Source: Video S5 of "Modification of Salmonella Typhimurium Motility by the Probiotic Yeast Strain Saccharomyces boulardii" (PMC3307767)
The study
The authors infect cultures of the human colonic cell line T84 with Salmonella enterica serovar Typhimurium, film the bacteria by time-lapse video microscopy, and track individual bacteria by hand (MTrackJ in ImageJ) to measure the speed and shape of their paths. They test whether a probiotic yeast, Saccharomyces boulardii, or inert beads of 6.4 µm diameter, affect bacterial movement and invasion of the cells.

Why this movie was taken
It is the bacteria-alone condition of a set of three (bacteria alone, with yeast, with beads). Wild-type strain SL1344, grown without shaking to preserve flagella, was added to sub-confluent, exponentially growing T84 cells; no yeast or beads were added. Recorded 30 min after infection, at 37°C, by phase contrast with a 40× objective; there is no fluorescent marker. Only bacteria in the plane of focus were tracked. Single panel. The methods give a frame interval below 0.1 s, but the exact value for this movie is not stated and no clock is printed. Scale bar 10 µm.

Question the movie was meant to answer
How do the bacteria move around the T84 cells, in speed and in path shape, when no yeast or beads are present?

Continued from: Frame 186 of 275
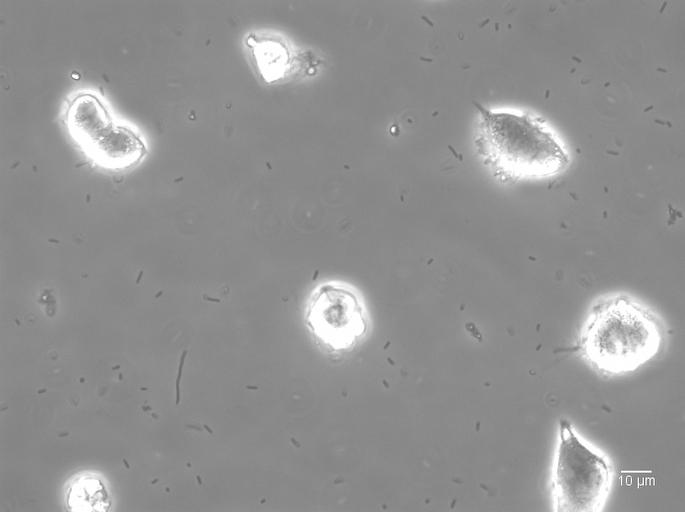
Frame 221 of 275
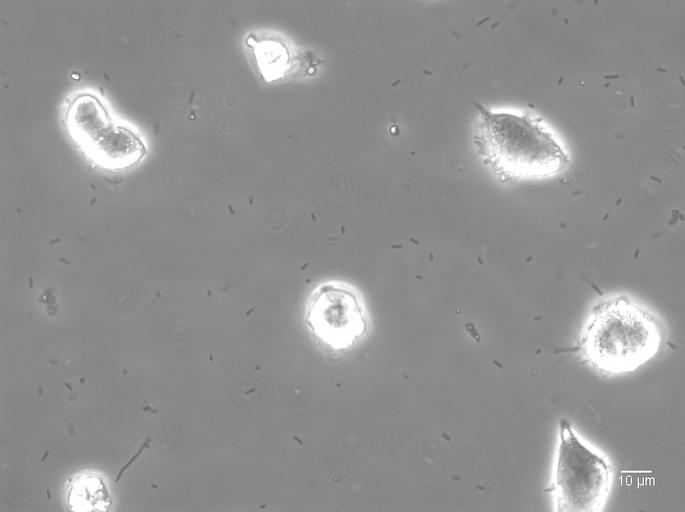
Long, smooth swimming now brings the filamentous bacterium up to a host cell, while ordinary rods keep searching. The filament travels about 30 µm at nearly the same 0.9 µm per frame, turning roughly another 30° in the sense noted earlier, which further supports surface-guided propulsion. Its leading end comes within about 2–3 µm of the lower left T84 cell's bright rim. The phase halo obscures the true margin, so this is an approach, not proven contact. It slides past a held pair of rods without dislodging them, and its slow pace persists.

Farther up, an elongated rod covers about 49 µm, or 1.4 µm per frame, curving slightly in the same rotational sense. Midway it forms a V with a slow or held rod, then separates and swims on while that neighbour stays nearly in place. As before, encounters between bacteria seem not to capture a swimmer. No T84 cell visibly ruffles.

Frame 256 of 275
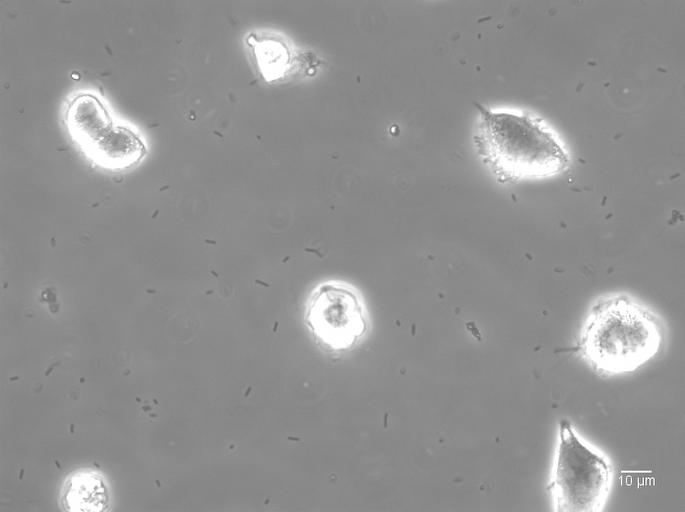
The filamentous bacterium reaches the lower left T84 cell and slides past it, so even this encounter is not a visible capture. Its pace falls to about half while its leading part overlaps the host's bright rim and its body swings steeper. It then speeds up again and is lost from sight, either beyond the field or behind the host and its halo. Steric drag or transient adhesion could explain the slowing. The rounded host shifts by about 1 µm away from the filament, starting only after the filament's tip overlaps its rim and against its earlier slow creep, while the other T84 cells keep still. Its bright interior also changes. The filament probably nudged or rocked a loosely attached host, which is not evidence of ruffling.

Elsewhere, one rod starting above the central round cell swims about 58 µm in 29 frames, or 2 µm per frame. Its heading bends smoothly by roughly 20°, without a visible tumble. An elongated rod moves nearly as fast toward that host. Just above the host, two rods newly meet in a V, with the outcome still open. The clump and the rods near the right-hand process stay held.

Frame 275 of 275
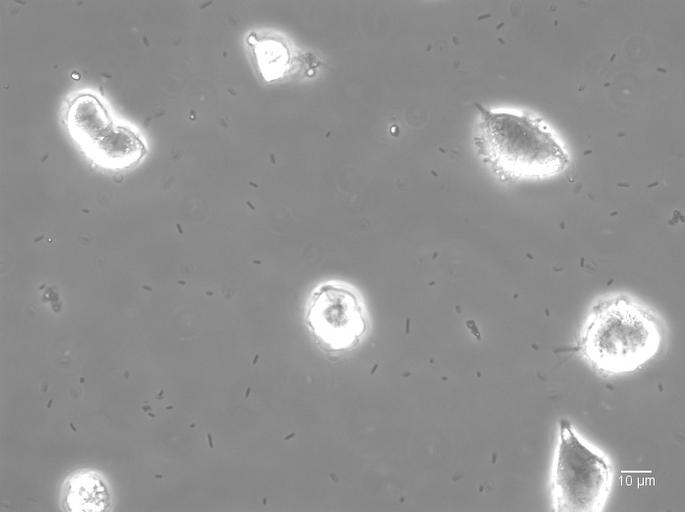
Swimming resolves the V above the central round T84 cell: its two rods run side by side for several frames, then part, so their contact formed no lasting attachment. One swims off at about 1.9 µm per frame, the other slower and on a diverging heading. The circling rod covers another 35 µm while turning by roughly 65°. It has now followed about three and a half clockwise loops, some 500 µm in all, without a visible stop or tumble, so one bacterium can spend the whole movie re-searching one patch without touching a host. Another rod passes a slower one at about 2 µm per frame without stopping.

The elongated rod reaches the central host's margin and is then lost in its halo, leaving docking or passage over the cell unresolved. The filament is not seen again, and the two rods beside the lower left host's upper rim have gone. On the spindle-shaped cell, a dark dot with a bright surround replaces a rod on the upper right margin, so a held bacterium has probably tilted end-on; no ruffling is clear.

With the clump and the rods near the right-hand process still held, the movie ends as a search: straight or curving runs, and mostly reversible contacts.

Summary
Flagellated *Salmonella* search the surface around T84 cells, and some bacteria are held in place. Frame numbers give the timing; if the interval is below 0.1 s with none skipped, the movie lasts under about 28 s. From frames 1–6, rods swim along their own axes in different directions, which rules out flow, while others stay put. Fast swimmers cover about 2 µm per frame and slower ones 0.3–1 µm. Paths are straight or bend smoothly, mostly clockwise in this view; one rod circles about three and a half times (frames 3–275) on a radius near 24 µm. Another advances slowly along a straight line while its body swings almost every frame (frames 1–60), a wobbling swimmer rather than a tethered cell.

Meetings between bacteria usually end quickly (frames 41–54, 256–275). Host contacts also often end without capture (frames 98–151): one rod slides along the spindle-shaped cell's margin and leaves. Other rods persist on that margin, and one stays off the right-hand cell's process throughout. A filament about 18 µm long enters by frame 89, swims at about 0.97 µm per frame with a brief slowdown when another rod crosses its tip (frames 142–151), and passes the lower left T84 cell by frame 256. No ruffling or uptake is clear, as expected over so short a time.

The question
Partly answered. Without yeast or beads, free bacteria swim along straight or curved paths in many directions. Across 177 paths longer than 20 µm, the median speed is about 1.5 µm per frame, with the middle half at roughly 1.0–1.7 and fast rods near 2. That exceeds 15–20 µm/s for typical to fast rods if the interval is below 0.1 s and no frames were skipped. The exact speed needs the true interval; other work gives about 30 µm/s for *Salmonella* near glass or host cells (PMC3406100). Of the 116 paths that turn by more than 20°, 100 turn clockwise. Abrupt turns were rare, although a sharp reversal could split a path and escape this count. The held fraction must be analysed separately. This movie alone cannot show whether yeast or beads change movement, or measure invasion.

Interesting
1. Body length goes with path shape. Among rods faster than 1 µm per frame, those looking shorter than 2.3 µm turn by about 10° per 10 µm, and those over 3.6 µm by about 3°, with little difference in speed. Tilt can shorten a rod's image, so confidence is moderate. In other work, predivisional doublets also swim straighter than singlets and visit more host cells (PMC9325389). The tight circler, which re-searches one patch, shows the cost of curving. Membrane staining, with paths scored against true length and height, would test this.

2. The filament's bend flips by about 15° to each side almost every frame (frames 108–214). This suggests a stiff, bent body rolling against its flagella, with good confidence; the true roll rate could be faster than the frames can follow. Whether it is one undivided cell or a chain is unknown. Faster imaging with membrane, DNA and flagellar stains would distinguish these.

3. The lower left T84 cell shifts about 1 µm away from the filament, starting as the filament's tip overlaps its rim (frames 229–256), while other T84 cells keep still. The filament may nudge a loosely attached host. Because this cell had already crept slowly, coincident rounding or rocking is possible; confidence is moderate to low. Longer movies with a membrane label, comparing host movement with and without contact, would help.

